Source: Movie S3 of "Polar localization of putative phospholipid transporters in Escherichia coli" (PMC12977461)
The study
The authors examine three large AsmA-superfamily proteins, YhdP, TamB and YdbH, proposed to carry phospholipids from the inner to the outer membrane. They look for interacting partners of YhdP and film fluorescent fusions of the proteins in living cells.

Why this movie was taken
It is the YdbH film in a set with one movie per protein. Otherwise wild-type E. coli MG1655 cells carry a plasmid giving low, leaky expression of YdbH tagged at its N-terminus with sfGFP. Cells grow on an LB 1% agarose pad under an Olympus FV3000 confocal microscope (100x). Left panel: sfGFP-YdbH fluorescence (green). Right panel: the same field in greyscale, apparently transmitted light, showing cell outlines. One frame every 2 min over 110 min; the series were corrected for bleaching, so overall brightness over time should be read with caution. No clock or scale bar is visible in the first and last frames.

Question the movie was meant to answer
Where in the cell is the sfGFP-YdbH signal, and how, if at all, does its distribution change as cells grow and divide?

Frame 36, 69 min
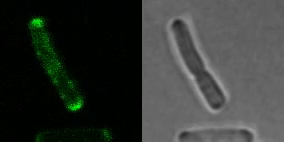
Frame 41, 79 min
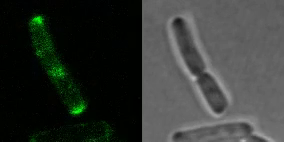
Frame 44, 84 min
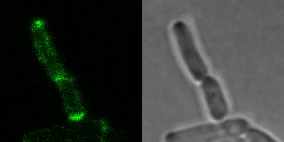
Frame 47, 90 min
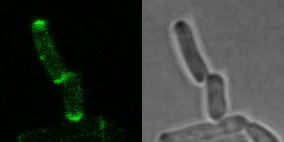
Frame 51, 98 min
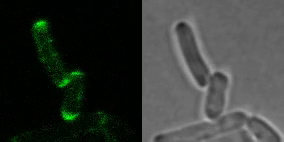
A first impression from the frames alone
YdbH fusion joins the division site only late in constriction, then stays as a new polar cap in each daughter. Seen: a two-sided waist is present by about 55 min without a lasting fluorescent band. Signal rises as the waist cuts in (71-79 min), becomes a line across the cell at 82-84 min, and splits into one arc per daughter pole by 96-102 min. Inference: YdbH's inner-membrane end is not an early divisome marker but follows septal closure or new-pole formation, and old caps could be retained septal pools from earlier divisions. This would put a proposed lipid carrier where the outer membrane must invaginate last. Two apposed membranes explain part of the rise, but not the arc on the daughter's exposed edge.

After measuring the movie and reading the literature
YdbH brightens the pinching site before visible separation
In the one dividing cell filmed, a proposed lipid-carrying protein brightens where the bacterium pinches in two, at least 2-6 minutes before the frame that the authors seem to mark as completed division, and both new cell ends then carry a bright cap; whether it arrives before the inner membrane has actually closed cannot be told.

What could not be tested comes first. No uniform membrane marker, septal-closure marker, second YdbH film or photo-marking exists here, so whether YdbH arrives before the inner membrane closes, and whether the same molecules are inherited, is not shown.

YdbH is one of three long proteins thought to carry phospholipids to the outer membrane of E. coli. The source paper concludes that all three go directly to the poles after division.

What is seen, in 1 of 1 YdbH divisions: the waist signal, summed across the cell and divided by the flanks, is 1.12-1.27 up to 65 min, then 1.41, 1.89 and 2.34 in 6-min blocks from frame 35 as the waist narrows. Brightness rank within the cell, immune to monotonic bleach correction, rises from 0.55-0.75 to 0.94. The patch becomes a line and then two arcs by 90-94 min, which mostly stay bright to the end.

How far this exceeds geometry: a simulated evenly labelled pinched cell reaches at most 1.45, perhaps 1.6 if contrast was stretched. The first step, 1.41, is therefore not evidence of recruitment; the signal from 73-77 min is. That is 2-6 min before frame 41, which seems to carry the authors' completion arrow.

What goes against a tidy reading: the waist was nominally as elevated by z-score at 41-45 min, before clear constriction. Junction brightness continues to grow after frame 41, as the paper's wording 'accumulated strongly' allows. The paper's population mean of 100 YdbH cells has no mid-cell peak. 

Other films: TamB, 1 of 1 cell, has paired waist spots from frames 16-18 (1.82), some 20 min before its apparent arrow frame, though the ratio then falls before arcs form. YhdP, 0 of 1 constriction, stays at 0.89-0.99 while pinched and reaches 1.4-1.6 later. DedD is a septal ring that disperses. There is thus no basis for a claim about the whole family.

The new-pole caps are in the source paper. Its Fig 2F also shows the mid-cell patch, without comment. What is left as new is a measured time course from one YdbH and one TamB cell that weakens 'only after'. Septum-to-pole retention is described for Pal (abstract only). 

The first reader's observation stands, with arcs somewhat earlier than stated. The inference that YdbH follows closure or new-pole formation is compatible with the data; old caps as septal remnants, and lipid supply to the invaginating outer membrane, are untested.

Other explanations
1. Authors' model, or its near neighbour: recruitment to nascent poles only after septal closure, which bright field cannot time (about 35%). For: much of the gain follows frame 41; no YdbH midcell peak in the population mean. Against, for the literal version: signal is above the geometric ceiling before the arrow frame, and their own Fig 2F shows a mid-cell patch in the arrow panel and the one before it. 
2. Geometry plus contrast stretch alone (about 12%). For: explains the core-of-cell rise and all of frames 35-37; late YhdP waist values of 1.4-1.6 are near this ceiling. Against: 1.89-2.34 in frames 38-43, and old caps 2-3.5 times flank where geometry predicts 1.0-1.1. 
3. Focus change or other imaging artefact (about 8%). Against: no focus step, rank measure agrees; no z-stack to exclude it. 
4. Leaky plasmid expression or the tag helps drive the caps: cannot be excluded and compatible with the leading view. The fusion is reported functional, but chromosomal fusion was imaged only for YhdP.

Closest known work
Nearest opened paper: PMC12977461 (source, read). Same: late new-pole arcs, static caps, even the frames that show the mid-cell patch. New here: a measured waist-versus-time series for one YdbH cell and one TamB cell, which puts brightening before the apparent arrow frame and questions 'only after'. 
PMC13464000 (YdbL-YdbH-YnbE, keyword passages opened): no cellular localisation of YdbH in the passages returned. 
PMC6377625 (Brucella TamB homologue MapB, keyword passages opened): membrane fractionation and a division role, no septal imaging in passages returned. 
Not opened, abstracts only: PMC11559426, Pal at mid-cell and retained in new poles, the closest known kind of behaviour in another protein; PMC7066135, Pal capture at the septum; PMC4458516, CpoB/Tol at constriction; PMC8620860, BAM enriched at mid-cell.

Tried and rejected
Core-of-cell brightness: rejected as evidence, geometry alone can give 2-4 fold. Rise at frames 35-37 as proof of enrichment: withdrawn, it lies below the simulated ceiling. Earlier weak midcell ridge: close to flank noise, not excluded. YhdP frame 13 value (0.37) discarded as misplaced; its other waist points were placed by eye, so this negative control is weak, and it rises to 1.4-1.6 at frames 25-33. TamB waist width was not measured; its foci are uneven and its ratio falls from 3.02 (frames 25-27) to 2.01 (31-33) before the arcs appear, which sits poorly with simple build-up. Neighbouring YdbH cell: right end brightens from 16 to 91 in a fixed box and falls back to 49, but the division is off-field, unusable. DedD as uniform-membrane control: rejected, it is itself septal, and its faint lines after division were not measured. File label swap for movies 1 and 2: rejected, figures match the labels; only the stated durations look exchanged.

